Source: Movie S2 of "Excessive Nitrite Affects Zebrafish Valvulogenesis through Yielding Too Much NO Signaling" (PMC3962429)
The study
The authors raise zebrafish embryos in water containing different concentrations of sodium nitrite, with the same amount of sodium chloride as control, and examine their development, mainly that of the heart and its valves.

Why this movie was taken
It is part of the general description of exposed animals, alongside a matching movie of unexposed controls. A group of larvae kept in 100 mg/l sodium nitrite from 10 to 76 hpf (hours post fertilization) is filmed in one dish, in a single panel. The mechanical stimulus is given with a metal needle, the long, blurred, dark bar when it is in view. The image shows no fluorescent marker, clock or scale bar. Frame interval and strain are not stated for this movie. The methods describe a pigment blocker (PTU) and anaesthesia for imaging morphology, but dark pigment is visible here, and whether either was used for this movie is not stated.

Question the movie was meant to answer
How do nitrite-exposed larvae behave when left alone and when mechanically stimulated with a needle?

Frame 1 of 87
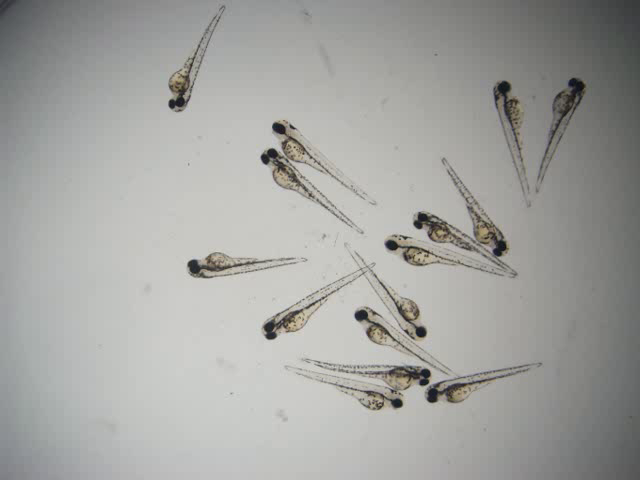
About fifteen zebrafish larvae, exposed to nitrite until roughly three days of age, lie in the dish with no needle in view, so this frame gives the resting posture before any touch. In normal larvae of this age, touch excites trigeminal neurons in the head or Rohon-Beard neurons in the trunk. These drive hindbrain reticulospinal cells, including the Mauthner cells, and spinal motor neurons, which contract the trunk muscle on one side in a fast bend and then alternate sides to swim. The needle will test that whole chain, while the undisturbed period tests spontaneous swimming. Nitrite could weaken either, for instance by oxidizing haemoglobin, generating nitric oxide or impairing the heart, although larvae this small still get most of their oxygen by diffusion through the skin.

The animals' gross anatomy looks largely intact: trunks are mostly straight, eyes are darkly pigmented, melanophores line the body, and yolk remains to feed them. Many lie on their sides, showing one eye and the yolk in profile. That alone does not show toxicity, because larvae commonly rest this way before the swim bladder inflates. Heart function cannot be judged at this scale, and one frame cannot separate quiet rest from paralysis.

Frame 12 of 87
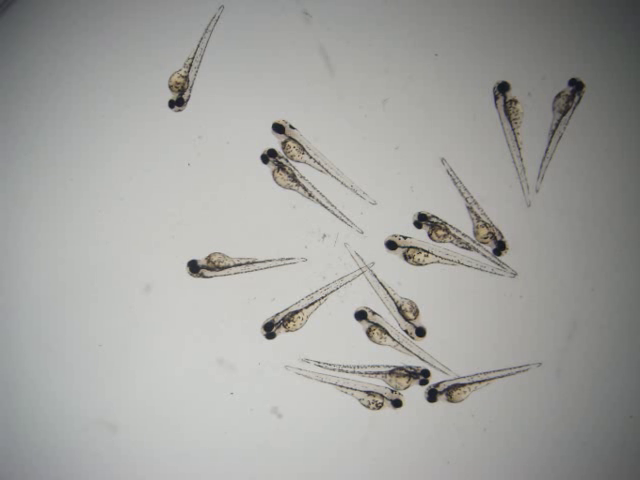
No larva starts a swimming bout in this undisturbed stretch: all fifteen keep their positions and trunk postures, and no tail bends in any frame I can compare. The spinal swimming circuits are therefore either quiet or failing to drive visible muscle contraction. That is weak evidence of nitrite toxicity, because normal larvae near three days also lie still for long spells between bouts, and the unstated frame interval leaves the length of this pause unknown.

Several animals rest with tails crossed or bodies nearly touching, and this does not stir them either. Steady contact is a poor test, since touch-sensitive neurons respond mainly to the onset of a touch. Quiet rest, nitrite-weakened nerve or muscle, and anaesthesia would all look the same here; needle contact will be the more telling test. A heartbeat or small fin movements could be missed at this scale, so stillness does not mean the larvae are dead.

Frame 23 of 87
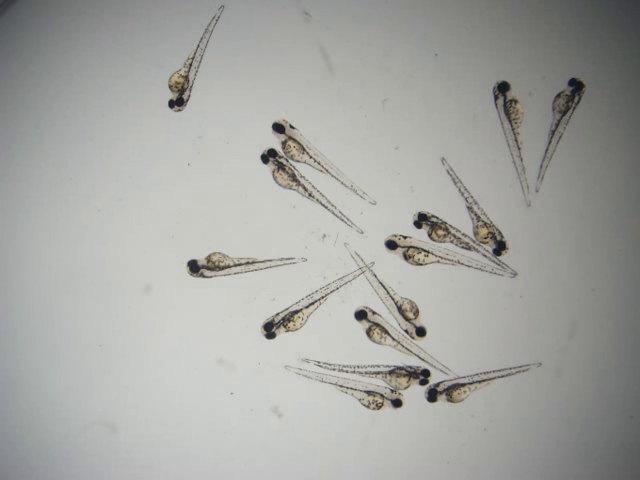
The larvae remain motionless: none of the fifteen bends its trunk, flicks its tail or changes heading, and the needle has not yet entered. The spinal circuits have therefore produced no visible swimming across roughly the first quarter of the movie. Because each animal would start its own bouts, silence in all fifteen says more than silence in one. It still cannot separate low drive from nitrite-impaired nerve or muscle, since zebrafish at this stage, before the swim bladder inflates, are often inactive, and the real duration is unknown.

The animals also do not drift, so the water is calm and this makes a clean baseline. When the needle arrives, a rapid body bend followed by tail beats would show a working escape circuit and muscle, whereas a straight body simply pushed along would not.

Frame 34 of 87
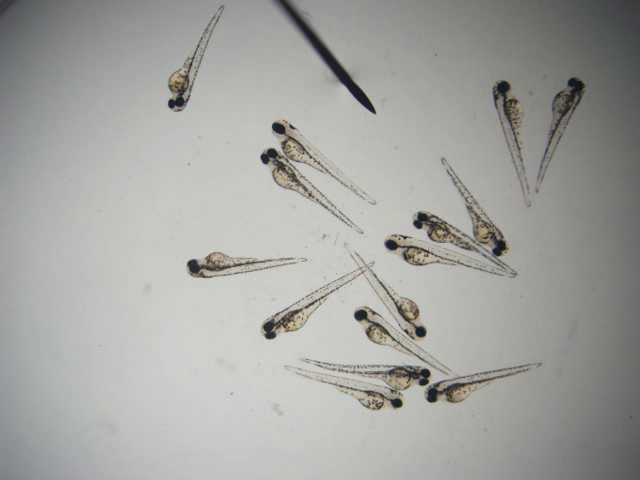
The larvae do not react to the needle's approach: all fifteen keep their posture and heading as it enters the water space around them, so no escape or swimming circuit has visibly fired. The needle first passes out of focus, and so probably above the animals, close to one larva's head and then near another's tail tip. It then sharpens in open water, near the depth at which they lie, but I see no contact with skin. Touch-sensitive trigeminal and Rohon-Beard neurons have therefore probably not been stimulated.

What may have reached the animals is a moving shadow, sensed by the retina, and slight water movement, sensed by lateral-line hair cells. Other work shows that visual startle is only emerging around three days and that escapes from looming objects or flow become robust later. Ignoring these cues is therefore little evidence of nitrite damage. The larvae also are not carried along, so any flow was gentle. The touch reflex remains untested.

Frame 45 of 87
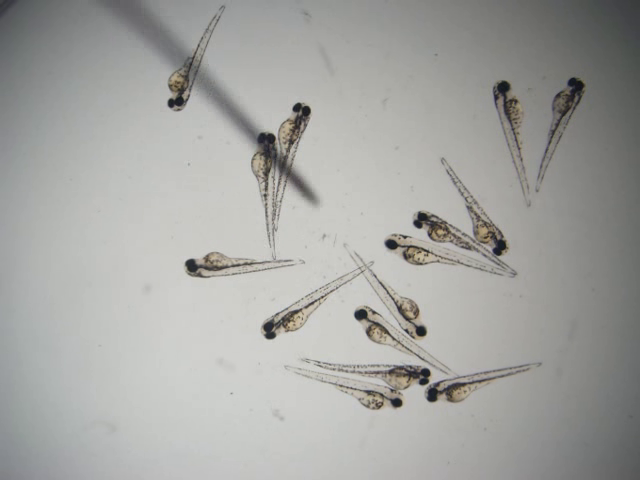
The first larvae to be touched make no recognisable escape. The needle sweeps into the side-by-side pair and turns both, at first carrying their tails along in its direction of travel while their heads stay within a fraction of a body length. The one that lay on its side has also rolled, now showing both eyes. Simple pushing does not explain the last part: as the needle lifts and backs off, both bodies turn about 20° further within two frames, their tails swinging opposite to the shaft's movement. Release from the needle, or water drawn after it, would probably do this, but a brief muscle contraction is not excluded. Against swimming, both trunks end straight, neither head leads away, and both animals lie still once the needle is clear. The nearer larva's head end looks bent beside the shaft, but ring-shaped distortion around the shaft suggests refraction there rather than contraction.

Normal larvae of this age usually swim away from such contact, so the touch-to-muscle chain may be failing somewhere: in sensory neurons, hindbrain or spinal circuits, or muscle. Nitrite is a plausible cause, but anaesthesia would look the same. The other larvae stay at rest, apart from a slight shift of the one nearest the pair's tails, probably a passive nudge.

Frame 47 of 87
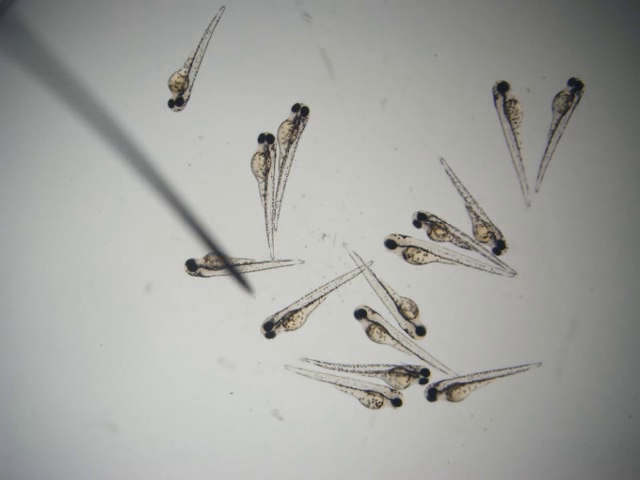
The pushed pair shows no delayed response: neither larva swims off or bends its tail after the needle lifts, and both stay exactly where it left them. Their spinal circuits therefore did not follow the push with a visible swimming bout, which favours passive displacement over a late or weak escape. A very brief twitch between frames is still possible.

The needle now crosses the trunk of the larva lying on its side below them, just behind the yolk, where Rohon-Beard neurons supply the skin. This animal neither bends nor shifts. The needle has sharpened, so it is probably close to the animal's depth, but the body is not pushed or dented and the tip lies beyond it, so the needle may be passing just above the skin. I would not yet count this as a failed touch response. The remaining larvae stay still, leaving the cause of the pair's silence, nitrite damage or anaesthesia, unresolved.

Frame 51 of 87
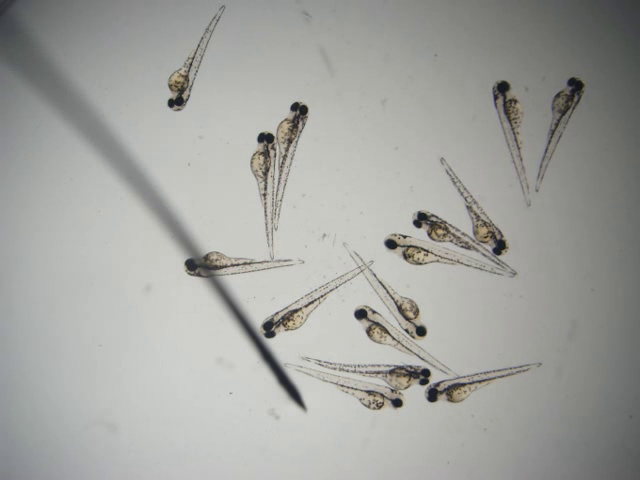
The larvae still produce no visible escape, even as the needle tip travels across the head of one animal, where trigeminal neurons supply the skin, and on to the tail ends of the pair lying side by side below it. The first animal neither turns nor bends and lies exactly where it was once the needle clears its head. Because the needle did not push it at all, the tip may have passed just above the skin, so this is a weaker test than the earlier push.

The tail tip of the lowest larva looks smeared beside the needle in a single frame, then lies in its old place. A light passive brush or blurring by the needle fits better than a swimming bout, since its trunk and head stay still. The larva on its side also stays put beneath the blurred shaft, supporting my suspicion that it was not touched. The earlier pushed pair remains silent, so a late response is less likely; nitrite damage and anaesthesia still cannot be separated.

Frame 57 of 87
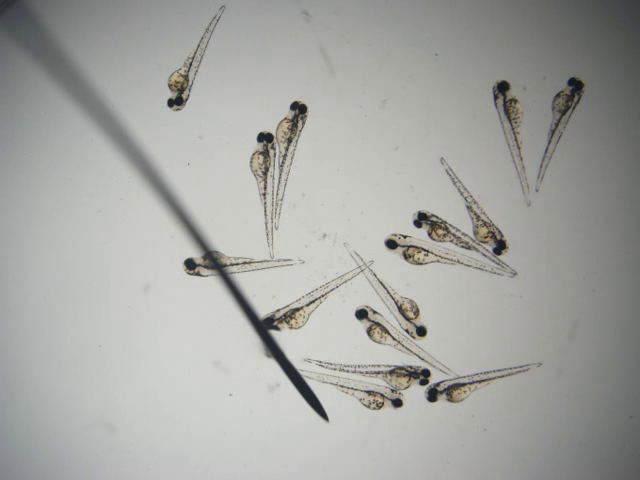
The larva whose head the needle shaft now meets does not escape. The shaft closes in on its snout and eyes, where trigeminal neurons supply the skin, and then covers part of the head. Its trunk stays straight and its tail tip remains in place, with no swimming bout. The shaft is sharp here, so it probably lies near the animal's depth, and the yolk and head end may have shifted very slightly away from it, as a light push would cause. Part of the head is hidden, however, so skin contact is likely rather than certain.

If it was touched, this adds a second, head-end failure to the earlier pushed pair. The approach was gradual, and a slow press excites rapidly adapting touch neurons less than a sharp tap.

The larva lying on its side also stays still under the shaft, and the lower pair's trunks do not bend as the needle covers a tail tip. Failure across several animals fits a shared cause, either nitrite or anaesthesia.

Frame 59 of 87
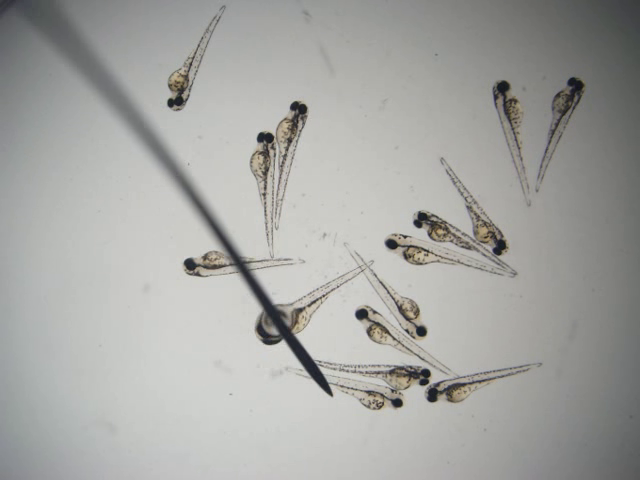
The larva under the needle still shows no escape. Its trunk stays straight and its tail tip keeps its place, so its spinal circuits have not driven a visible bend or swimming bout. Its head seems to swell and its eye to smear into a dark crescent, but this is probably optical: the rings surround the shaft and shift with it, as expected if the curved water surface around the needle acts as a lens.

If so, the shaft enters the water just above this head, so contact with the trigeminal endings there is less certain than I judged at frame 57, and this is weak evidence for a second touch failure. The blurred shaft over the larva on its side would then be above the water, explaining that animal's stillness. The lower pair's tails stay straight as the needle crosses them, again without proof of contact. The earlier pushed pair remains the best evidence for unresponsiveness, with nitrite or anaesthesia still possible causes.

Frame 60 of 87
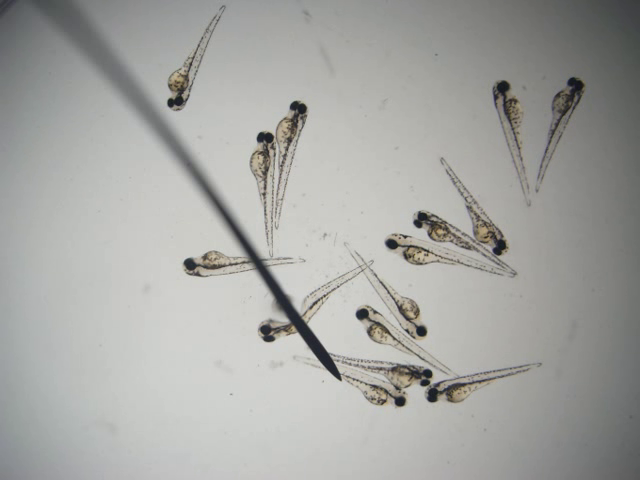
The lowest larva of the lower pair is now probably being pushed by the needle, and it shows no recognisable escape. As the tip moves, the tail and yolk shift the same way while the head moves only a little, so the body pivots without a clear C-shaped bend. Passive displacement fits best. Rohon-Beard endings in the trunk were probably stimulated, which would add a second touch failure to that of the earlier pushed pair. Its neighbour's head stays in place.

The larva under the shaft shows two normal eyes again now that the needle has moved off its head, supporting the earlier swelling as optical. Its trunk now looks sharply angled beneath the shaft, but its tail tip has not moved. Pressure from the needle or residual refraction probably explains this better than muscle contraction; an escape bend remains possible, so the next frames matter. The other larvae stay still. Nitrite damage and anaesthesia remain unresolved.

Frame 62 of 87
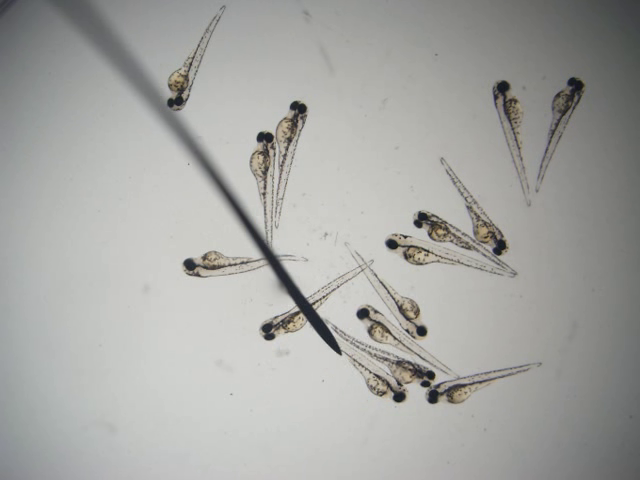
Both larvae of the lower pair are now swept round by the needle without a recognisable escape. Their tails swing together in the needle's direction of travel while their heads stay nearly in place, so each body pivots about its front end. Swimming would carry the heads away, and a Mauthner-driven escape would fold the trunk into a C; neither is seen, although a millisecond-scale bend could fall between frames. Contact along the tails should excite Rohon-Beard endings, making this a second good touch failure alongside the earlier pushed pair, and pointing to a block somewhere between skin and muscle.

The larva under the shaft looks nearly straight again, with its head and tail tip essentially where they were. The sharp angle at frame 60 was therefore probably refraction around the needle, not muscle contraction. The slight kink now seen in the side-lying larva's tail probably has the same origin. The untouched larvae remain still, and nitrite damage and anaesthesia are still not separable.

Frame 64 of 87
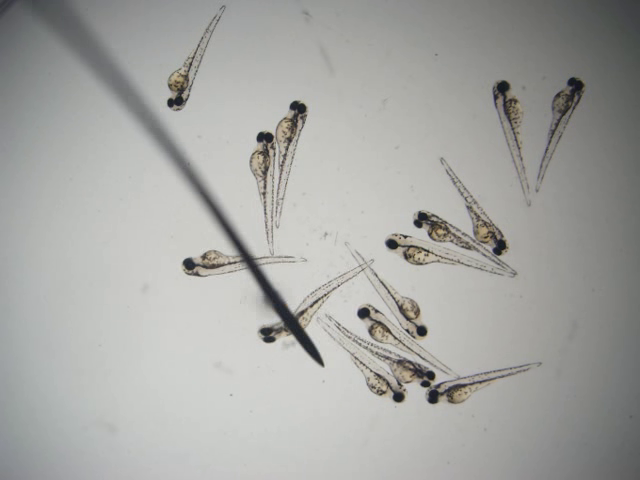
The lower pair, just swept round by the needle, shows no after-response. Once the needle withdraws, both larvae lie straight with their tails side by side and their heads where they were. Rohon-Beard excitation along those tails, if it occurred, did not lead to a visible swimming bout, as with the first pushed pair. Two pairs failing alike suggests a deficit shared by the group rather than one weak animal, though a very brief twitch could fall between frames.

The side-lying larva's tail straightens as the shaft moves off its former crossing point, supporting refraction as the cause of the kink. The larva nearest the tip again looks bent, now where the shaft crosses its yolk, and its eyes look flattened, yet its head and tail tip keep their places. Refraction probably explains this too, perhaps with some pressure, rather than an escape contraction. The untouched larvae stay still. Nitrite damage and anaesthesia remain unseparated.

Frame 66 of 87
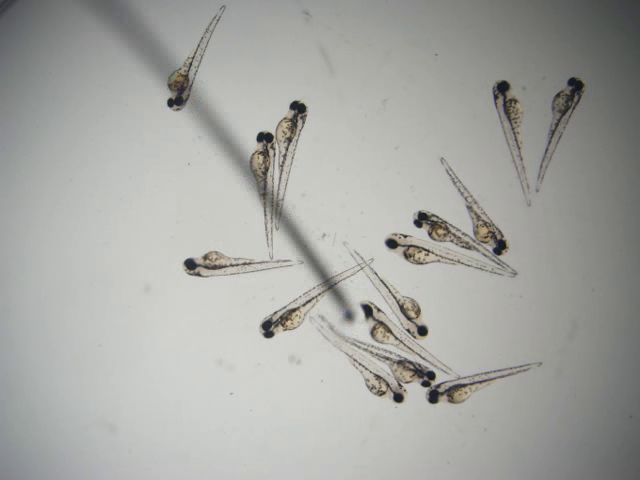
The larvae make no visible swimming response as the needle lifts from the water and its blurred tip moves over toward the head of the next animal. The larva that lay beneath the shaft is now uncovered. Its trunk is straight, its two eyes look normal, and its head and tail tip are almost where they were. Its apparent bend was therefore probably refraction rather than muscle contraction, and it offers little evidence that touch circuits were tested there. The side-lying larva's tail also looks straight now that the shaft no longer crosses it.

The lower pair's tail ends shift slightly away from the new needle position while their heads and trunks stay put. Refraction at the disturbed water surface or a small water displacement explains this better than swimming. The next larva's eye edge looks distorted beside the tip, probably for the same optical reason, so I would not yet count it as touched. The case for unresponsiveness still rests on the two pushed pairs, with nitrite and anaesthesia unseparated.

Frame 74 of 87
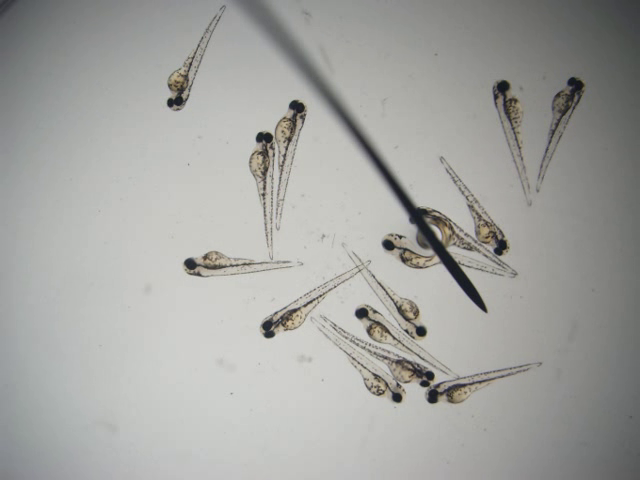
The larvae in the group of three now nearest the needle show no recognisable escape. The tip first reaches the tail of the animal lying above the close pair, where Rohon-Beard neurons supply the skin. Its tail looks curled beside the shaft, then is straight and back in place once the needle moves on, while its head and yolk never shift. An escape would probably have changed its position or heading, so refraction at the needle's entry point fits better than muscle contraction.

The needle then crosses the pair, and their yolks and trunks seem to bow around a bright ring. The ring travels with the shaft, the visible head stays put and both tail tips keep their places, so this too is probably optical. Contact is possible but unproven, because neither body is carried along. These are therefore weaker tests than the two earlier pushes.

The larva whose eye looked distorted at frame 66 now looks normal, supporting an optical cause. Untouched animals remain still; nitrite damage and anaesthesia are still not separable.

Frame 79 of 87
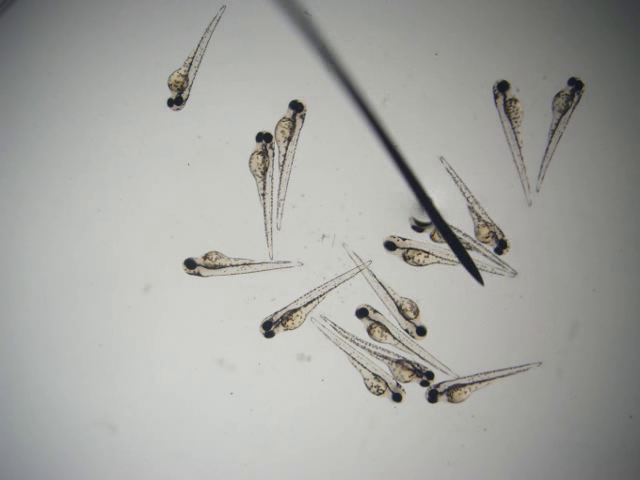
Neither larva of the close pair escapes, although the needle shaft stays across their bodies throughout. The lower animal, whose yolk and trunk seemed bowed at frame 74, straightens as the ring around the shaft moves off it, and its head and tail tip have not moved. That supports refraction over muscle contraction. The ring then passes to its neighbour's head, where the eye smears into a dark crescent, as in the earlier larva at frame 59, while the visible tail stays straight and in place. An escape bend would not be expected to follow the ring from one body to the next.

The needle carries neither animal along, so stimulation of trigeminal or Rohon-Beard endings remains unproven, and this adds little to the two pushed pairs. Neither of those pairs swims or changes heading. One larva of the first pair, rolled upright by its push, has been tipping slowly back toward its side, its two eyes now closer together; without a trunk bend, this is probably passive settling. No untouched larva starts a swimming bout. The silence is still group-wide, fitting a shared cause, with nitrite and anaesthesia not separable here.

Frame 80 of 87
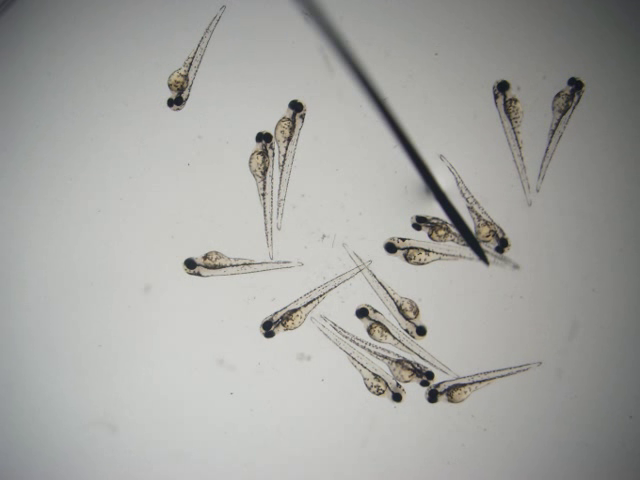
The close pair is now probably being pushed by the needle, giving the larvae a real touch rather than another optical effect. Both tails blur and shift together in the direction the tip is moving, while the heads stay in place, so the bodies begin to pivot about their front ends as the earlier pushed pairs did. Neither trunk folds into a C and neither head moves off, so passive displacement fits better than an escape. A tail flick in progress could also blur, but two animals flicking alike, in step with the needle, is less likely. Rohon-Beard endings in these tails are probably being stimulated, and the next frames will show whether a swimming bout follows.

The upper larva's smeared eye is again two normal eyes now that the shaft has left its head, confirming refraction there. The slight curve in the neighbouring larva's tail beside the shaft is probably optical too, since its head and tail tip barely shift. All other larvae stay still.

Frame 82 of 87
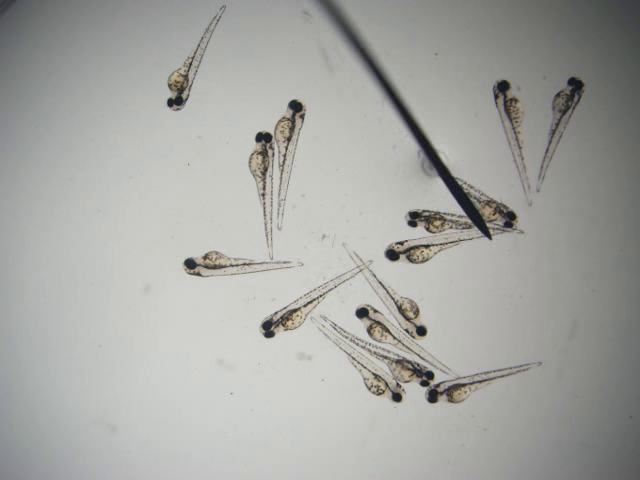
The nitrite-exposed close pair follows the needle again without an escape, so the push suspected at frame 80 is now well supported. As the tip keeps moving the same way, both tails swing further with it, while the heads stay close to where they were; the upper head slides forward only slightly, and the lower one moves a little the opposite way, as in a pivot. The trunks stay nearly straight, and almost all of the movement ends when the needle slows. Self-generated swimming would not be expected to stop in step with the needle.

The larva beside them, earlier affected only optically, is now truly displaced: its head is carried about a quarter of a body length in the direction of the push, its yolk shifts the same way, and its body turns by nearly 20°, so that it lies more across the shaft than alongside it. The needle or the pair's tails probably pushed it. Its tail is largely hidden, so a bend there cannot be excluded.

This makes a third pushed pair in which skin contact, probably exciting Rohon-Beard endings, produces no recognisable bout, although contact is still continuing. All other larvae remain still; nitrite and anaesthesia remain unseparated.

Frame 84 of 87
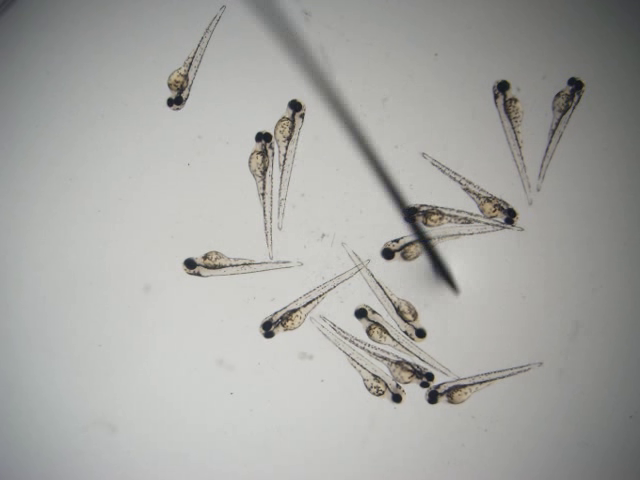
The third pushed pair shows no after-response: once the needle leaves their tails, both larvae stay where it swept them, tails together beside the neighbour's head, and no swimming bout follows. If the push excited Rohon-Beard endings, the signal still did not become visible trunk contraction, either during contact or just after it.

The displaced neighbour's tail, hidden at frame 82, is now uncovered and straight, with its head and yolk still where the push left them. That weakens the possibility of a concealed bend, although a brief earlier one could have been missed. The pale curl at its tail tip beside the shaft was transient and probably refractive.

The shaft then moves over the pair's front ends. The lower larva's head shifts very slightly and its yolk looks narrowed against the shaft, which fits refraction or a light nudge better than an escape, since its tail stays put. All other larvae remain still. The deficit looks shared across the group, but nitrite damage and anaesthesia remain unseparated.

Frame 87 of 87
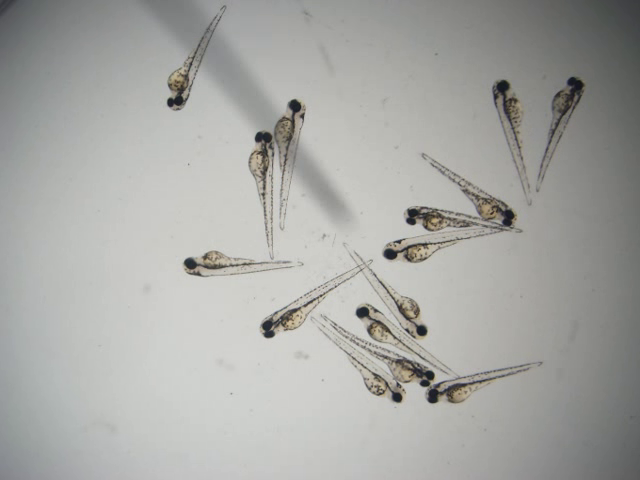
The nitrite-exposed larvae end the movie without a swimming bout as the needle lifts, blurs out of focus and passes above other animals. The last-pushed pair and their neighbour stay essentially where the needle left them. The lower larva's yolk, which looked narrowed at frame 84, is round again as soon as the shaft leaves it, so that change was optical. One larva of the first pushed pair has tipped almost fully back onto its side, its two eyes now nearly overlapping, without bending its trunk; settling under gravity fits best. Shifts of a few animals near the withdrawing needle are tiny and fit water movement.

Across the movie, no larva visibly swims spontaneously, and three pushed pairs show no recognisable escape, although twitches between frames could be missed. The movie thus shows a group-wide lack of locomotor response, despite largely intact gross anatomy. The block could lie in touch neurons, hindbrain or spinal circuits, or muscle; poor circulation or oxygen delivery is a possible contributor. In the matching movie of unexposed controls, about six of thirteen larvae bend their tails before the needle arrives and one curls strongly after a push, although another is carried along without a visible bend. That makes nitrite the likely candidate if both groups were handled alike, but this movie alone cannot establish that, or whether the larvae are alive.

